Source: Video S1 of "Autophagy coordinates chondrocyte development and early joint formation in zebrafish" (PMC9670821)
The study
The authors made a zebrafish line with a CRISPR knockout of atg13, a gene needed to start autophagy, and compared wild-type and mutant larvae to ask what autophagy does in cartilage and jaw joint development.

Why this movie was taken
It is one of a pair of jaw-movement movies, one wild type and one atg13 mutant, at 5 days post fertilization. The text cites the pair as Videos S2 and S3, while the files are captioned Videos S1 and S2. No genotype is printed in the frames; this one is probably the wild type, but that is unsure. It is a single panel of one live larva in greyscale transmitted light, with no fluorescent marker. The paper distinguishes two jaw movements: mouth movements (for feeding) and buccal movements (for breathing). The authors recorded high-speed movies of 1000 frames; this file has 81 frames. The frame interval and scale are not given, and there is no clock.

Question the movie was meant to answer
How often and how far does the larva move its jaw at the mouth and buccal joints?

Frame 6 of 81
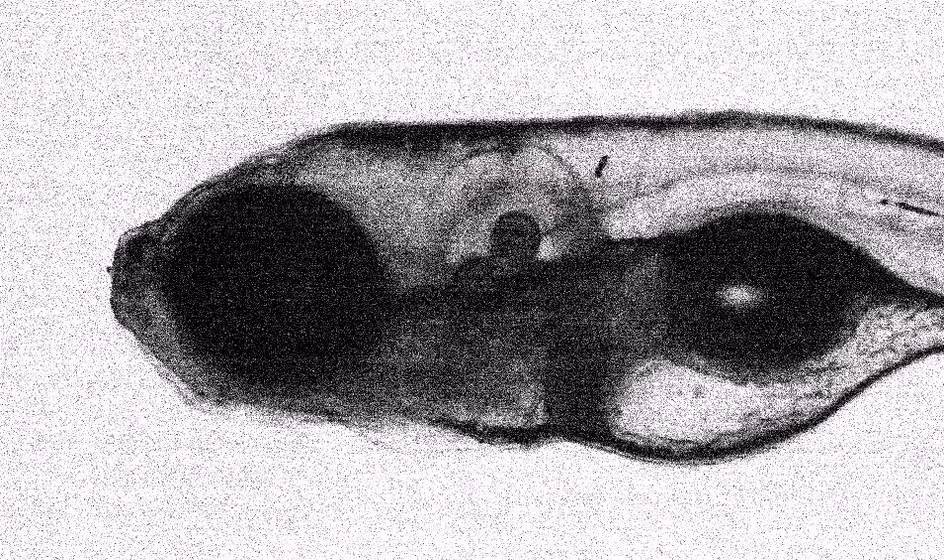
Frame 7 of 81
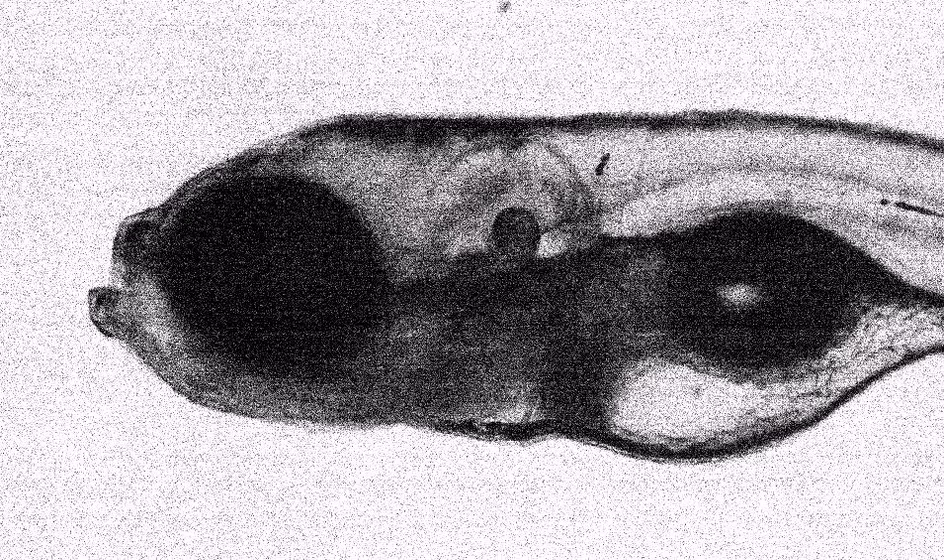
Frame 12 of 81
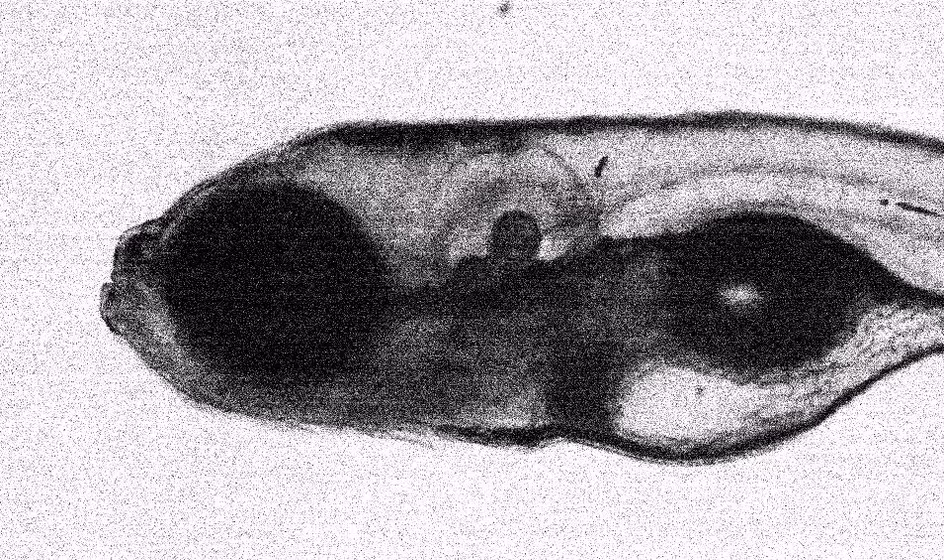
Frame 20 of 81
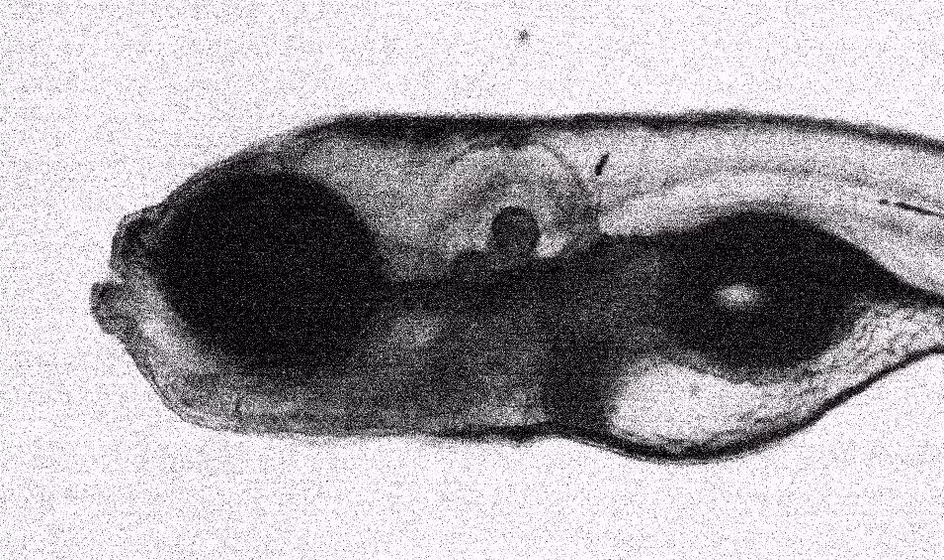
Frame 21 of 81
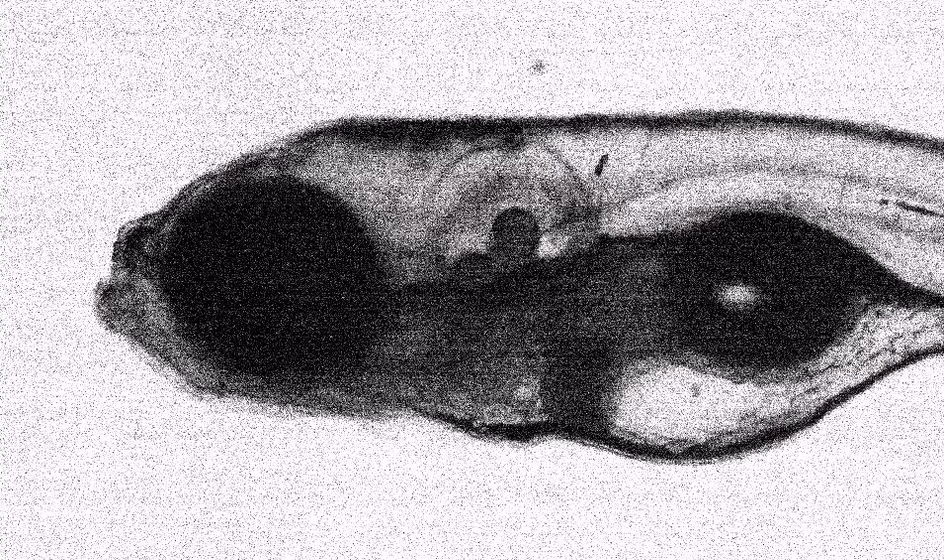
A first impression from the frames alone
Compression above the resting floor level is caught only between the two strokes of a pair, not after the second. Seen in frames: the throat floor rises above rest, often with a ventral corner, at 6, 21, 36 and 78, each between the first and second gape of a pair. At 6, 36 and 78 the lower lip is also drawn further back than at rest. In the fourth pair the floor is drawn up at 60, as the second gape opens. After the second gape the jaw returns to the ordinary closed posture and the floor stays rounded, then settles (8, 23, 38-39, 61-62, 80-81). Inference: the pair may be one compound act (expand, squeeze hard, re-expand, relax) rather than two copies of one breath. Active compression would belong to the middle, and passive recoil would end it. Fish generally are known to make cough-like double reversals that clear the gills, so a clearing act is one candidate. A breath doublet, or early recruitment of the protractor hyoideus for the second gape, are others.

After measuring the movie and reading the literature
Throat lift between paired gulps, none after last
In one zebrafish larva the throat floor was lifted above rest between the two gulps in 5 of 5 pairs, clearly also just before the first gulp in 2 of 5, and in 0 of 5 sampled endings after the last gulp, so the lift is not confined to the middle of the pair.

What could not be tested comes first. No muscle or water flow was imaged, each phase of a stroke fills one frame, and the frame interval is uncertain: Methods say high-speed, the supplement says one frame per second, and the heartbeat cannot decide. The first reader's own refuting test, full frame rate, is not available.

A larva that gulps lowers the floor of its throat to draw water in and raises it to push water on. The first reader saw the floor rise above rest only in the middle of a pair of gulps and proposed one compound act: expand, squeeze, expand again, relax.

I fixed every frame to the eye, ear and skull roof, because the head itself tilts, and measured the ventral outline. The mid-pair lift is real in 5 of 5 pairs (+3.0 to +8.5 pixels; resting scatter 1.1), though weak and differently shaped at frame 60. After the second stroke no sampled frame rises above rest (0 of 5). In the four complete endings the floor returns smoothly, within about two frames' time constant. That half stands.

The word 'only' does not. Before the first expansion the floor is clearly lifted in 2 of 5 pairs, at frames 19 (+9.1) and 34 (+7.6), as much as in mid-pair; frame 19 has the same outline as the mid-pair lifts (r = 0.96). Frame 76 is within noise. So a lift precedes 7 of 10 expansions and follows 0 of 5 last ones (p = 0.026, one larva). A unit of 'lift, then expand', run twice and left to relax, fits this best, at about even odds.

Several results cut against it. Two of five before the first stroke is not distinguishable from none of five after the last (p = 0.44), nor from five of five (p = 0.17). At the pre-first catch rate, missing all five final lifts would happen 8% of the time. At 6, 36 and 78 the mouth is closed and the lip drawn back, which suits a forceful closing and the first reader's idea. Mouth opening accompanies only some lifts.

The other larva makes single small gapes; its floor rises slightly in 15 of 15, in the gape frame only. That fits a muscle that raises the hyoid while lowering the jaw, but it gives no test of the pair.

The paper plots counts and widths, not order within a burst. The nearest work describes clustered gapes in larvae of this age. What is left is the floor order in five pairs of one fish. A cough is a guess.

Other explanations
1. Compound act with an active mid-pair squeeze (first reader). For: 5/5 v 0/5 (p = 0.008), retracted lip in 3 of 5, smooth relaxation at the end, pre-first lift in only 2 of 5. Against: 19 and 34 are lifted as much as mid-pair; 60 lifts with the mouth open. About 0.25.
2. Sampling or aliasing as the whole account. For: each phase lasts one frame; the supplement gives 1 frame per second, Methods say high-speed; further strokes could hide; 8% chance of missing all five final lifts at the pre-first catch rate. Against: similar order in five bursts, smooth recoveries. The heart signal (0.26 cycles per frame) cannot settle the interval, since a 2-3 Hz beat could alias to that at 1 fps. About 0.2, and a limit on every account.
3. Cough or gill-clearing reversal. For: paired strokes. Against: no flow marker or irritant, so untested. About 0.05.
4. Drift or head-tilt artefact. Rejected: lifts persist after head-fixed registration and at all thresholds and are visible by eye.

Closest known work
NEAREST: PMC8265374 (opened): 18 fps lateral gape recordings of 3-9 dpf zebrafish, with 'distributed' and 'clustered' (<10 events) gape patterns. Same: clustered gapes with quiet intervals. Differs: gape only in the passages read; what is left is the floor-height order within a pair (5 pairs, one larva).
PMC2270811 (opened): protractor hyoideus mainly elevates the hyoid and depresses the mandible. Same: a mechanism joining floor lift to opening. Differs: anatomy, no kinematics.
PMC4203728 (opened): catshark embryo buccal pumping, compression during mouth closing. Differs: species; no doublets in the passages read.
PMC7240303 (opened): suction feeding in larval Sparus, gape and hyoid kinematics, flow reversal at closing. Differs: feeding strikes, no doublets in the passages read.
PMC9923008 (opened): zebrafish larval buccal movements irregular until about 8 dpf. No floor kinematics in the passages read.
Cough searches returned no kinematic cough paper in fish.

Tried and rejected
Posterior-body registration alone: leaves head lift in the floor measure; replaced by head-fixed registration. It made 76 look raised (about +6 to +8), which the head-fixed measure does not support. Heart rhythm as a clock: ambiguous between about 10 fps and an aliased 1 fps. Automatic lip-gap measure: false gaps at closed, retracted 6 and 78 and zero at visibly open 34; discarded. Claim that mouth opening accompanies every lift: rejected, mouth closed at 6, 19, 36, 78. Duplicate-frame check: none.

